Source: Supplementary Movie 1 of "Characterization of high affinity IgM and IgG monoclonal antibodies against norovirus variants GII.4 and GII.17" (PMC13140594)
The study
The authors immunised mice with norovirus virus-like particles (VLPs, empty capsids without genome) of strains GII.4 and GII.17, made hybridomas, purified IgM and IgG antibodies, and studied how they interact with the capsid, using ELISA, surface plasmon resonance and high-speed atomic force microscopy (HS-AFM).

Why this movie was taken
It is a single-molecule view of purified GII.4 VLPs and one antibody, 14A10, a pentameric IgM with ten antigen-binding arms. No cells are present. VLPs were fixed on APTES-treated mica and imaged in PBS in tapping mode at room temperature; 14A10 was added during imaging (whether before or after the first frame is not stated). VLPs are roughly 40 nm across, IgM about 30 nm. There is no fluorescence: colour is height, dark low and white high, with a bar in nm (0 to about 21) whose maximum varies slightly between frames. Single panel, 0.12 s per frame, printed clock 0.00 to 15.00 s. Scale bar 20 nm.

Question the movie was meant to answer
How does the surface of a VLP look over time in the presence of 14A10, and does any antibody interact with it, where and for how long?

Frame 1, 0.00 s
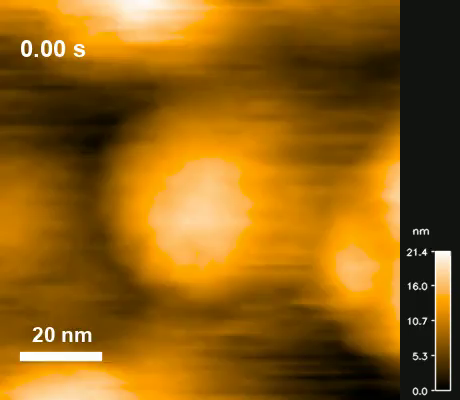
The central particle is a norovirus VLP, an empty shell built from the capsid protein VP1. In the T=3 capsids known from structural work, 180 VP1 copies pair into 90 dimers. Their S domains form the closed shell and their P domains project outward as spikes, carrying the sites that bind host glycans and most antibodies. 14A10 is a pentameric IgM, so even if each arm binds weakly, several arms gripping repeated spikes could hold it by avidity, while single-arm contacts should let go quickly. The movie tests which of these occurs, and where on the capsid.

At the start the VLP is intact and immobilised, about 40 nm across at its base with a rounded top roughly 16–17 nm up the height scale. That is well short of its diameter, probably because the tip cannot reach the mica between crowded particles, perhaps with some flattening too. Individual spikes are not resolved, and no discrete antibody stands out on its top. Other tall particles, probably VLPs, crowd the edges of the field. To the right, a smaller peak about 12 nm wide sits against one of them, with material of intermediate height between it and the central VLP. It could be 14A10 or part of the neighbouring capsid; shape alone cannot decide, but movement might.

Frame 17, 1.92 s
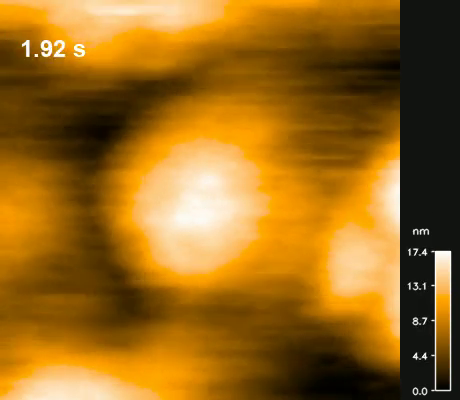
A mobile molecule, probably a 14A10 IgM, visited the VLP for about 1.1 s and then left its imaged surface. It first shows as a streak low on the gap-facing flank at 0.12 s, and by 0.24 s it adds roughly 6–7 nm there. At 0.48 s only a thin streak remains, pointing into the gap. From 0.60 to 1.08 s it lies instead over the shoulder facing the neighbouring particles, adding 6–8 nm, plausible for a flattened IgM. At 1.20 s it is back low on the flank. It thus moved more than 10 nm between successive frames, as if few arms gripped at once and exchanged between P-domain spikes. One roaming antibody or successive visitors would look alike, and tip disturbance is possible, though the neighbours stay undistorted.

By 1.32 s the extra material has gone, and the VLP is a smooth dome of about 17 nm through 1.92 s, its brightness reflecting the lower height maximum. The capsid survived and no lasting multi-arm grip formed. The small peak stayed put, which favours a neighbouring capsid or something firmly attached.

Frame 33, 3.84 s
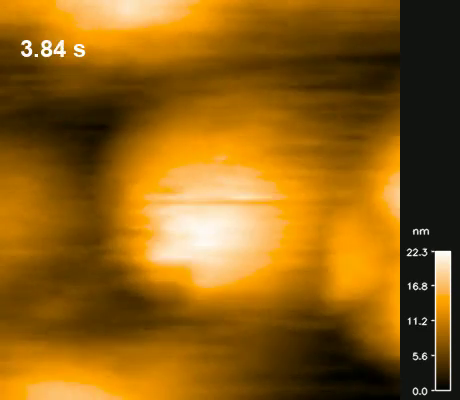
Contact, probably by 14A10, resumes in fits and starts and then becomes continuous. The capsid is bare until 2.40 s. A short streak appears low on the side facing the small peak at 2.52 s, a broad cap about 22 nm high covers the crown and gap-facing shoulder at 2.64 s, and almost nothing remains at 2.76 s. So large a cap lost within one frame suggests that an IgM landed with too few arms bound to P-domain spikes, although a tip disturbance could also do this.

From 2.88 s material stays low on the flank, first as streaks and then as a patch up to 8–9 nm above the bare slope. By 3.48 s this has spread up the side of the crown as a continuous cap reaching about 22–23 nm, against 17–18 nm when bare. This suggests that the tethered antibody climbed and engaged more spikes, though a second molecule could also have landed. At 3.84 s its notched edge and a brief drop across the cap suggest that it keeps shifting; a tip jump could also cause that line.

Unbroken contact has lasted about 1 s. The earlier visitor may only have slipped down the side rather than left. The small peak keeps its height, fading only because the scale expanded.

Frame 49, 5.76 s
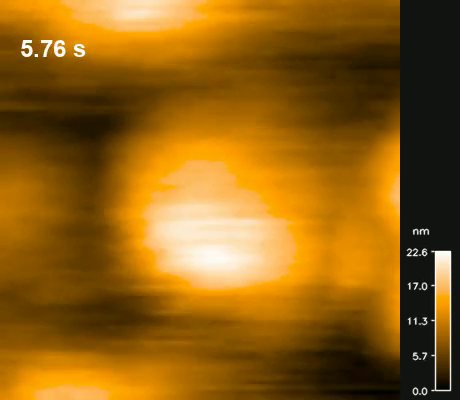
The antibody, probably 14A10, now holds on to one side of the VLP's crown instead of touching and leaving. The raised cap persists throughout, with peaks near 22–23 nm, and contact has been unbroken for about 2.9 s. The cap is centred about 15 nm from the capsid's apex, toward the small peak. There it adds about 6–9 nm, while the apex itself gains only about 1 nm. Several IgM arms probably share the load, so when one P-domain spike is released, others keep the molecule in place while that arm rebinds.

The hold is not rigid. The notch fills by 4.44 s, streaks fringe one flank at 4.80 and 5.16 s, and by 5.76 s the highest material has moved a few nanometres farther down the side, leaving the opposite shoulder near bare-capsid height. The antibody may be pivoting or stepping between spikes, though pushing by the tip or exchange with a second molecule could contribute.

At 5.76 s the small peak is blurred and about 2 nm lower than at 4.20 s. The tall antibody on the same scan lines could cause this, so it only slightly weakens my view that the peak is firmly fixed.

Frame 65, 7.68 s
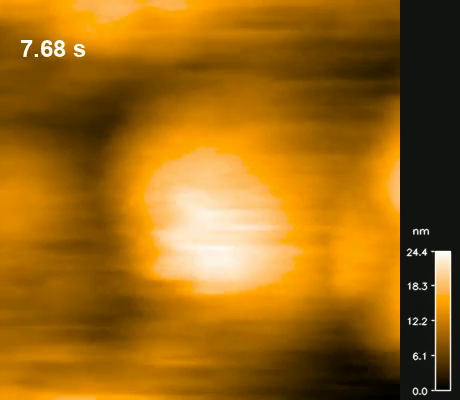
The antibody, probably 14A10, stays on the same side of the crown while switching between a lower posture and a taller, lopsided one. From 6.12 to 6.72 s the cap is rounder and adds only about 6 nm locally, against 9 nm at 5.76 s, with most peaks near 20–21 nm and a brief 22 nm at 6.24 s. Its footprint does not widen, but its centre moves a little back toward the apex. More arms may have bound neighbouring P-domain spikes and drawn the IgM down, or tip pressure may have flattened it.

By 7.08 s the cap is tall again, about 9–10 nm above the bare slope, and piled to the side as at 5.76 s. At 7.32 s it reaches out in streaks toward the small peak, as a loosely held arm or Fc part might. By 7.68 s it has drawn back and spread somewhat; its apparent peak near 24 nm is partly a raised height baseline, and the surroundings put it near 22 nm. Unbroken contact appears to have lasted about 4.8 s, unless one antibody replaced another.

The small peak reappeared in place at 6.12 s, so its earlier blurring is weak evidence that it had moved.

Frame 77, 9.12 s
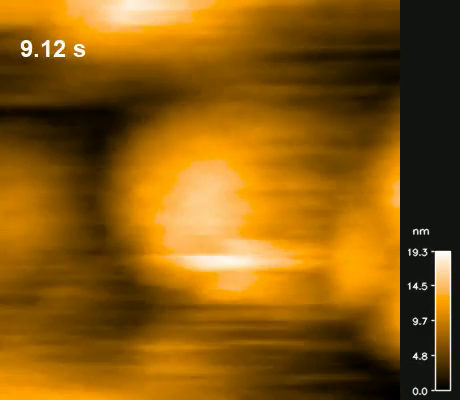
The antibody, probably 14A10, loses its hold on the VLP in steps over about a quarter of a second, after some 6 s of unbroken contact. Through 8.88 s its cap still reaches about 21–22 nm against a level background and keeps rearranging over the same side of the crown, 8–10 nm above the bare slope. That suggests its arms exchange among a local group of P-domain spikes. At 8.88 s a thin streak also extends past the opposite flank, perhaps a freed arm or a shift under the tip.

At 9.00 s the cap shrinks and retreats from the crown to a patch low on the gap-facing flank, with one separate streak above it. By 9.12 s only a smaller streaked patch is left there and most of the crown is down to about 15 nm, close to or slightly below its earlier bare height. The drop is real, since the particle at the upper edge stays near 18–19 nm. A retreat and shrinkage before release fits arms letting go in turn until too few share the load, though the tip may have helped dislodge the IgM. The rounded capsid survives, and the small peak stays put.

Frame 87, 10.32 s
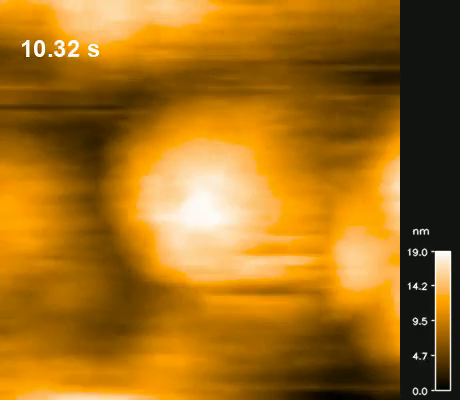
The antibody, probably 14A10, has let go of the crown, and the VLP now receives only brief contacts on the side facing the gap. A trace low on the flank at 9.24 s is gone by 9.36 s, leaving a smooth dome of about 16–17 nm, so seconds of binding left no visible damage to the shell. Streaks then appear near the gap at 9.48 and 9.60 s, are gone at 9.72 s, return about 5 nm high across the gap-facing shoulder at 9.84 s, vanish at 9.96 s, and come back lower on the flank at 10.08 and 10.32 s.

Such on–off contacts fit one or a few arms catching P-domain spikes and releasing within a frame or two. They recur on the side where the long contact began and ended, so the IgM may be lingering in the gap, perhaps held lower down or by the neighbour. New arrivals, or the tip overshooting this steep side, remain possible.

At 10.32 s the crown reads about 18–19 nm, but the background has risen by about 1 nm as well, so it is still bare.

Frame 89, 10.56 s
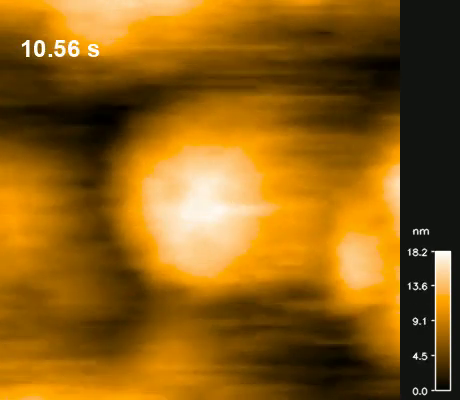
The flank contact, probably by 14A10, breaks again within a single frame, and the VLP stays essentially bare. The streaks seen low on the side facing the small peak at 10.32 s are gone at 10.44 s, leaving a clean rounded edge. A release this quick fits one or very few arms letting go of P-domain spikes before others could bind and add avidity.

At 10.56 s one thin streak runs from the crown toward the small peak, higher on the capsid than before. It spans only a few scan lines, so it may be a fleeting touch by an arm, but a tip overshoot would look the same. The gap beside the VLP also looks slightly fuller, which would suit an IgM lingering there, though the change is close to frame-to-frame variation.

The crown stays a smooth dome near 18 nm, so no new cap is forming.

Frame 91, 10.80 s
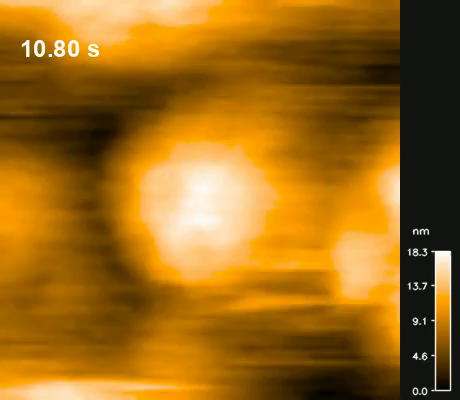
A mobile molecule, probably 14A10, is sampling the gap between the VLP and the small peak without regaining a hold on the crown. At 10.68 s a narrow streak about 14–15 nm high crosses almost the whole gap, some 4 nm above the material there, and shorter streaks return low on the VLP's flank. By 10.80 s these are largely gone. The gap material now cuts off abruptly, and a fainter streak lies lower, near the foot of the small peak.

Such changes fit an IgM moving within one scan, perhaps reaching P-domain spikes on both particles but gripping neither with enough arms. A crossing streak does not prove a bridge, because the tip could drag a loose molecule or overshoot the steep flank. Recurrence in this gap modestly supports a lingering antibody.

The crown stays near 18 nm, with no new cap. The small peak looks broader and more ragged, possibly from contact there, but one frame cannot show that it moved.

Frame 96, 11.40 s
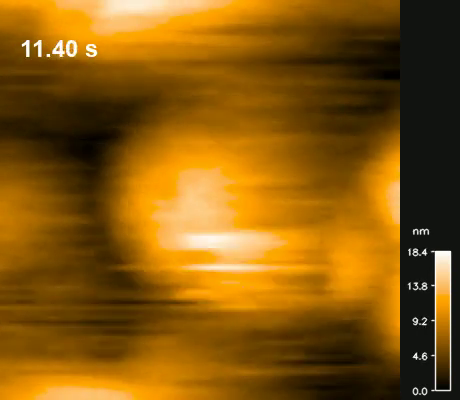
A molecule, probably 14A10, catches the VLP again and stays for about half a second, this time on the flank beside the gap rather than spread over the crown. At 10.92 s streaks appear both across the crown and on that flank. By 11.04 s they give way to one flank patch, which at 11.16 s is broad and about 21 nm tall, tall enough to be an IgM with its core raised above the spikes. More than one arm may briefly have shared the load on neighbouring P domains. By 11.28 s it is split, and by 11.40 s only separated streaks about 18 nm high remain, one of them nearer the crown, as if the grip is loosening and shifting.

This strengthens the case for an antibody lingering near the gap, though a new arrival would look alike. The bare crown sinks to about 15 nm, but the small peak and the particle behind it drop too, so this is probably a height-baseline shift rather than capsid damage.

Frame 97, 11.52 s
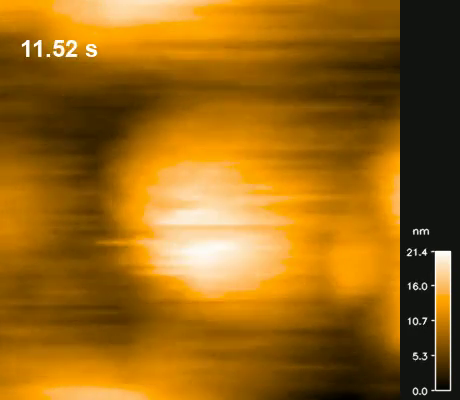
The molecule on the VLP, probably 14A10, regains its grip instead of letting go, and spreads from the flank onto the crown within one frame. The separated streaks of 11.40 s have become a broad cap peaking near 21 nm. Its thickest part stands about 4–5 nm above the neighbouring shoulder of the crown, which stays near bare height at 16–17 nm. As in the earlier climb, this change from streaks to cap suggests that a few tethering arms held the IgM close enough for others to catch nearby P-domain spikes. It corrects my reading at 11.40 s that the grip was loosening, although a second molecule could have landed instead.

The hold still looks unsettled. A brief drop crosses the cap, and a thin streak reaches past the flank away from the gap, either a loose arm or a tip jump. Contact has now lasted about 0.6 s, and the small peak stays in place.

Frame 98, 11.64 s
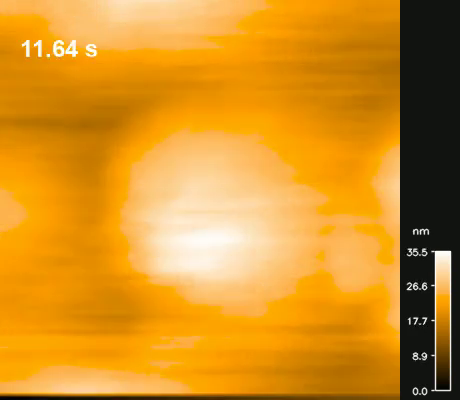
The antibody, probably 14A10, keeps its regained hold on the VLP, and the capsid itself has not swollen. The apparent growth comes from a shifted height baseline: the surroundings, the small peak and the neighbouring particles all rise by about 12–14 nm together, and only a thin strip at the frame edge now sets zero.

Measured against its own shoulder, which corrects to a near-bare 16–17 nm, the crown still carries a cap about 5–6 nm thick over the same region as at 11.52 s. Contact has therefore lasted about 0.7 s. The loose streak past the far flank is gone and the cap's outline is smoother, which may mean that more arms are engaged with P-domain spikes and fewer swing free. The expanded scale also hides fine streaks, so this is only a hint. The small peak holds its position, and its apparent links to the VLP and the neighbour probably reflect the same shift.

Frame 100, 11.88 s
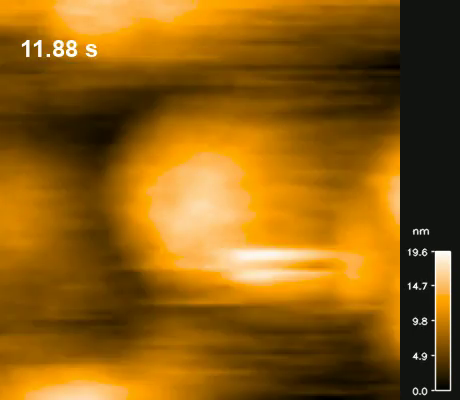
The antibody, probably 14A10, loses its renewed hold on the crown and slips back to the flank beside the gap, about 0.4 s after climbing up. At 11.76 s its cap is still there but starts abruptly between scan lines and has stretched toward the small peak. By 11.88 s the crown is bare at about 15–16 nm, and only two streaks near 19–20 nm remain, low on the flank and reaching across the gap. This weakens my hint at 11.64 s that more arms were engaging.

The dip between the streaks suggests that a molecule held by few arms moved during the scan, perhaps still touching P-domain spikes here and possibly the small peak too, though tip dragging could stretch it the same way. Retreat to the flank where contacts keep recurring favours one lingering IgM over new arrivals.

The baseline has reset, confirming that the capsid never swelled. Its lower edge looks cut away along a scan line, probably a levelling effect rather than lost VP1.

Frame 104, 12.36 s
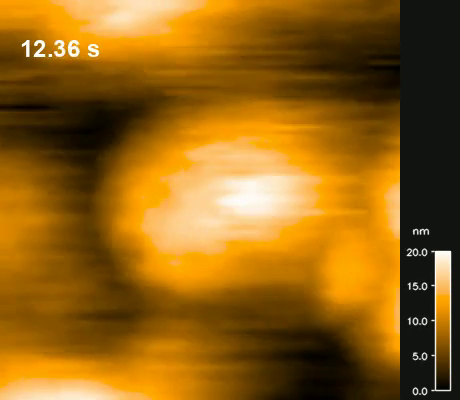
The antibody, probably 14A10, moves from the low flank to the upper shoulder of the VLP, on the side facing the neighbouring particles, within about a quarter of a second. At 12.00 s material lies both low on the flank and in streaks higher up, as if one IgM moved during the scan, though two molecules would look the same. By 12.12 s the low patch has gone and a single cap, about 22 nm high, lies some 20 nm from where the streaks were at 11.88 s. Loss below as the cap forms above favours transfer of one molecule, with a few arms holding while others catch new P-domain spikes.

The cap then eases to about 20 nm and slides a few nanometres farther out. At 12.36 s it still adds about 8 nm to the shoulder, while the rest of the crown is near bare height and a thin streak points into the gap. The IgM has settled off the crown rather than thinned over it. Near-continuous contact has lasted about 1.4 s. The capsid's lower edge is rounded again, supporting a levelling effect at 11.88 s, and the small peak stays put.

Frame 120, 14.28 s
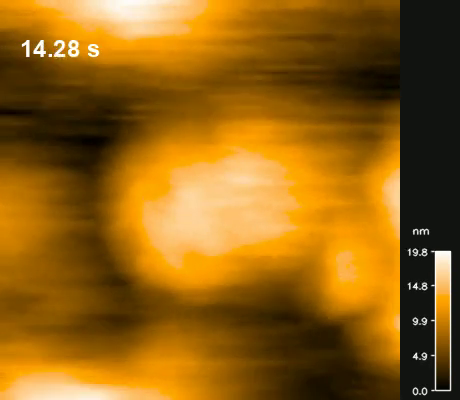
The antibody, probably 14A10, stays on the gap-facing shoulder and settles lower there instead of letting go. Until 12.84 s it still adds about 7–8 nm, with a streaked ridge near 19–20 nm. By 13.20 s the ridge has sunk to the level of the crown, about 16–17 nm. This makes the particle look like one broad dome, but the shoulder stands about 14–15 nm high, where it measured 11–12 nm in every bare interval, and the added material still reaches about 5 nm at its thickest. A lower, calmer patch could be an IgM with more arms drawn down onto P-domain spikes, or one held in a groove between capsids; partial loss of the molecule or tip pressure would look similar.

The thin streaks at 13.68 and 13.92 s cross this same patch and quieten by 14.28 s, so they are more likely small movements of the held molecule, or the tip catching it, than new arrivals. Contact has lasted about 3.4 s since 10.92 s.

The bare part of the crown is 15–16 nm and undamaged, and the small peak stays put.

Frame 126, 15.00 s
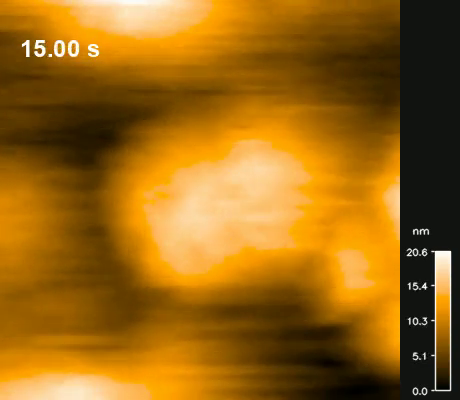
The antibody, probably 14A10, is still on the VLP at the end, lodged on the shoulder facing the neighbouring particles. The capsid has not returned to the round outline of its bare intervals. Its high area remains extended toward the neighbours, and the shoulder stands at about 15–16 nm against 11–12 nm when bare, with the added material up to about 6 nm thick. It is slightly higher than around 13.68 s, so the molecule is not fading away. A tip change is an unlikely cause, because the far side of the capsid and the small peak show no matching rise; a lasting local deformation of the capsid cannot be excluded.

Since 12.12 s the molecule has kept to this one place, with only small shifts and a serrated edge. That contrasts with its jumps of 10–20 nm earlier, and fits several arms holding P-domain spikes at once, perhaps helped by contact with the neighbour. Across the movie, probable contacts of about 1.1 and 6.2 s ended in release, while the last has run for about 4.1 s without release. One particle cannot give a reliable dwell time, and height alone cannot prove the visitor's identity. The capsid shows no visible damage.

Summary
A norovirus VLP presents repeated VP1 P-domain spikes, so a pentameric IgM can bind with several arms. Avidity prolongs contact while any one arm binds and releases. A mobile molecule, probably 14A10, visited the capsid from 0.12 to 1.20 s, switching between the low flank and the shoulder facing the neighbouring particles. After a bare interval and a one-frame cap at 2.64 s, it stayed from 2.88 s, first low on the flank and from 3.48 s as a cap on one side of the crown, adding about 6–10 nm there. The cap kept changing shape, as if arms were exchanging spikes, then shrank back to the flank from 9.00 s and was gone by 9.36 s.

Brief flank and gap contacts followed until 10.80 s. A third contact from 10.92 s moved between flank and crown, jumped to the upper gap-facing shoulder by 12.12 s, sank to a lower posture there by 13.20 s, and was still in place at 15.00 s. Between visits the crown returned to about 16–17 nm, so binding left no visible damage. The swelling at 11.64 s was a baseline shift.

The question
The movie answers this largely. The VLP surface alternates between a bare dome (0.00, 1.92 and 9.36 s) and one carrying extra, shifting material (7.68 s; also 11.64 s once the baseline is corrected). Something interacts with the gap-facing half of the capsid, in three main contacts: about 1.1 s, about 6.2 s, and one of at least 4.1 s that the recording cuts off. At 15.00 s no tall cap stands on the crown, but the shoulder remains about 4 nm above its bare height. The study's own tracking of this recording also follows the antibody on that shoulder to the last frame. Reversible binding with confined movement suits a multi-arm IgM, but neither its arms nor the capsid spikes are resolved. Height cannot prove that the visitor is 14A10, distinguish one molecule from several, or exclude disturbance by the tip. Three contacts on one particle cannot give a reliable dwell time.

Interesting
1. Every contact stayed on the half of the capsid facing its neighbours, and they often began and ended low on that flank. An IgM may linger between capsids, touch both and rebind; in other work, IgM crosslinks hepatitis B subviral particles (PMC13648718, preprint). Confidence is low to moderate, because tip overshoot favours steep slopes. Isolated VLPs, a rotated scan direction and a non-binding IgM would test this.

2. During the long contact the cap switched between a lower form, adding about 6 nm, and a taller, lopsided one, adding about 9 nm, without widening when it sank. This could be arms stepping among local P domains while the IgM tilts; its Fab units are known to pivot at a hinge (PMC9588798). I am moderately sure of the rearrangement, but unsure of the mechanism. Comparing IgM with its Fab or monomer, at several tapping forces, would separate multi-arm exchange from pushing.

3. The last contact became almost stationary after moving to the upper shoulder, and sank from about 8 to 5–6 nm without leaving. It may be a more fully bound state than the roaming one. I am fairly sure that material stays there, because the shoulder never overlaps its bare range of heights, but less sure why it became lower. Longer recordings, antibody washout and antibody-free VLPs would help.

